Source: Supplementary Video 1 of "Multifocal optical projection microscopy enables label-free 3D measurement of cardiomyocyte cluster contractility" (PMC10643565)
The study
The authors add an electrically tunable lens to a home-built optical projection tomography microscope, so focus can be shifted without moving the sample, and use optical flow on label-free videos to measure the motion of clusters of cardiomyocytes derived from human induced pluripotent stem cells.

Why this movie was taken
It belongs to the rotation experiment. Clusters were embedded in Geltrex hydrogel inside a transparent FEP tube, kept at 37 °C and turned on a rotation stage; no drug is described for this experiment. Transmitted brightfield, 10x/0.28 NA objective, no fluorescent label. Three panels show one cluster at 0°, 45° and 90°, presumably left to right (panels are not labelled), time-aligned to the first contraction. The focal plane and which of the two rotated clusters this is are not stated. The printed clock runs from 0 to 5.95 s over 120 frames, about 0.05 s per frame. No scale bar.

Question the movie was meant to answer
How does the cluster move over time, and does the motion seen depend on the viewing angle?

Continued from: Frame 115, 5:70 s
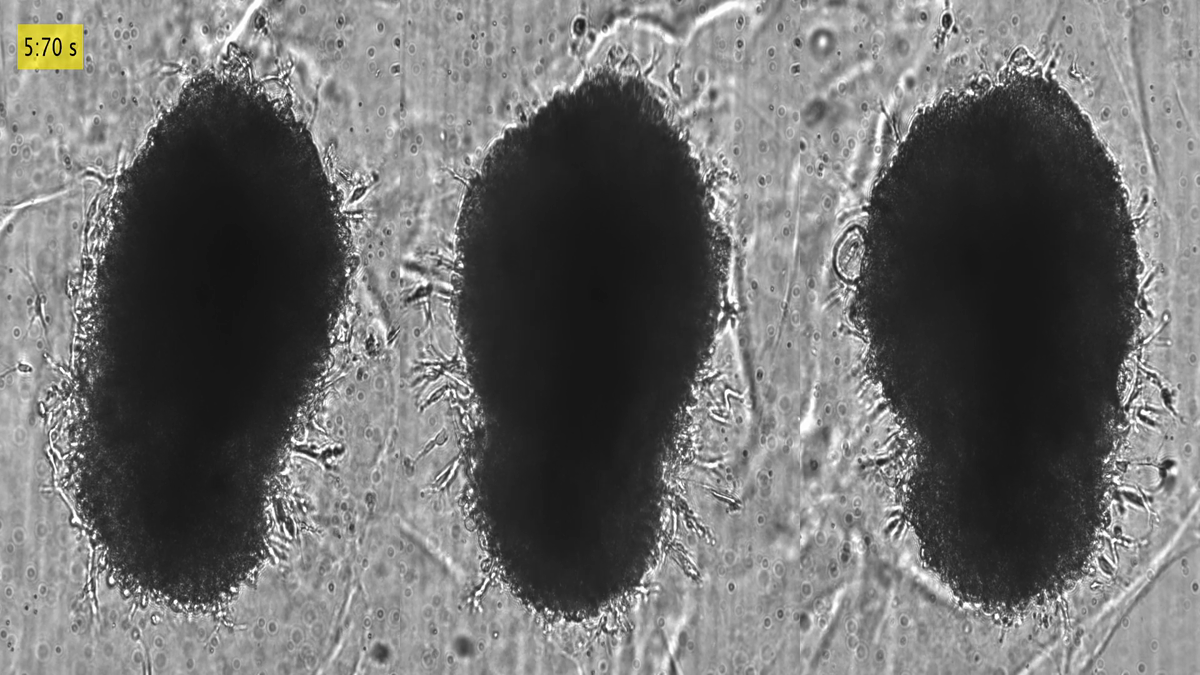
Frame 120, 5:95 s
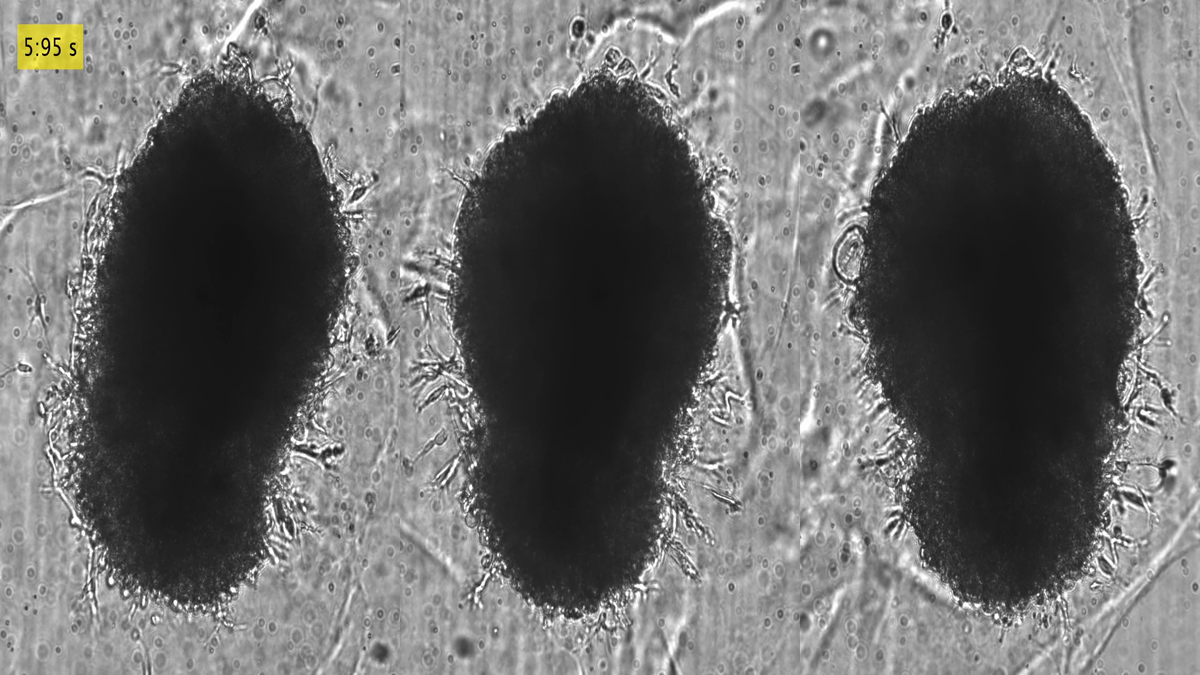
The cluster completes its seventh beat in the presumed 45° view. The broad-lobe pole reaches full extension by about 5.75–5.80 s, when its granules sharpen. They blur again near 5.85–5.90 s as the pole draws back, and by 5.95 s most of the extension is gone and the broad lobe's flanks sit farther out. Calcium removal has probably let cross-bridges detach, so strained tissue and gel restore the wide form about 0.3 s after onset.

At 90° the tissue rests through 5.95 s, as expected in diastole. At 0° the last frame shows a first faint movement all around the rim, on time for the next beat.

Over the whole movie, all three views show the same lengthwise stroke and return, at about 62 to 70 beats per minute, so the growing lag reflects separate recordings rather than direction. At matched phases the lengthening is about 2.5–3% in every view, while the broad lobe narrows by about 3% at 45° and 2% at 0° and 90°. Calling the long, narrow form contraction rests on timing, without a calcium signal. Processes near the poles move with the rim, and motion fades within about a quarter of the cluster's width.

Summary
The cluster behaves as one small piece of heart muscle that paces itself. Pacemaker-like cells probably start each beat and gap junctions spread it, since both poles start moving within about one frame (0.05 s). In every beat, including the first at 0.15 s, the tissue becomes about 2.5–3% longer and its broad lobe 2–3% narrower. It turns around about 0.1 s after onset and returns to a shorter, wider resting form within about 0.3 s. Calcium-driven shortening around the girth, followed by calcium removal and elastic recoil, would explain this, but no calcium signal confirms it.

After the shared first beat, strokes begin near 1.00, 1.85, 2.70, 3.60, 4.45 and 5.30 s at 90°; 1.05, 2.00, 2.90, 3.80, 4.75 and 5.65 s at 45°; and 1.10, 2.05, 3.05, 4.00 and 5.00 s at 0°, where another is just starting in the last frame. Mean intervals are about 0.86, 0.92 and 0.97 s, and within each view they vary little. The views therefore drift apart steadily, because they were evidently recorded separately. At 5.95 s the 90° view is at rest, 45° is ending its recoil and 0° is at onset.

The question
The movie answers the first half clearly: the cluster beats rhythmically at about 62–70 beats per minute, lengthening and narrowing before it recoils. For the second half, views must be compared at the same beat phase rather than the same clock time: at 2.95 s, 45° is extending, 90° is recoiling and 0° is still at rest. At matched peaks, every view shows the lengthwise stroke at similar size, slightly larger at 90°. Sideways motion differs modestly and repeatably: the broad lobe narrows by about 3% at 45° and about 2% at 0° and 90°. The narrower lobe mostly slides toward its pole, hardly changing width at 0° and 45° and swinging slightly to one side at 90°. So the main beat is visible from any of these angles, but its transverse part depends on the angle. One cluster cannot show how general this is.

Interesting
The cluster lengthens as it beats. This could mean that contractile cells run mainly around the girth of the broad lobe, or that the gel restrains the sides and poles unequally. I am sure of the shape change and fairly sure that it is contraction, because it is brief while the pauses are long. The narrower lobe may be partly pushed along. Simultaneous calcium imaging, plus α-actinin staining after clearing, would test both.

Beat rate differs between recordings, although each is steady. If they were made in angle order, the pacemaker may have sped up through warming, which is known to raise the beat rate of iPSC-cardiomyocytes (PMC10098744), or through light or recovery from handling. Ordinary drift is equally possible: in a companion movie of what looks like the same cluster at one angle, recordings at three focal planes also differ, at roughly 0.97–1.07 s per beat. Repeating angles in random order with logged temperature would test it.

Sprouting cells near the poles are carried along with the beating rim. The motion halves at about a tenth of the cluster's width into the gel and is small beyond a quarter, so the gel is stretched in a thin shell around the tissue. These cells may be non-muscle cells that anchor the cluster; I am confident of the local stretch, not of their identity or role. Beads in the gel, vimentin and troponin staining, and softer gels would test this.

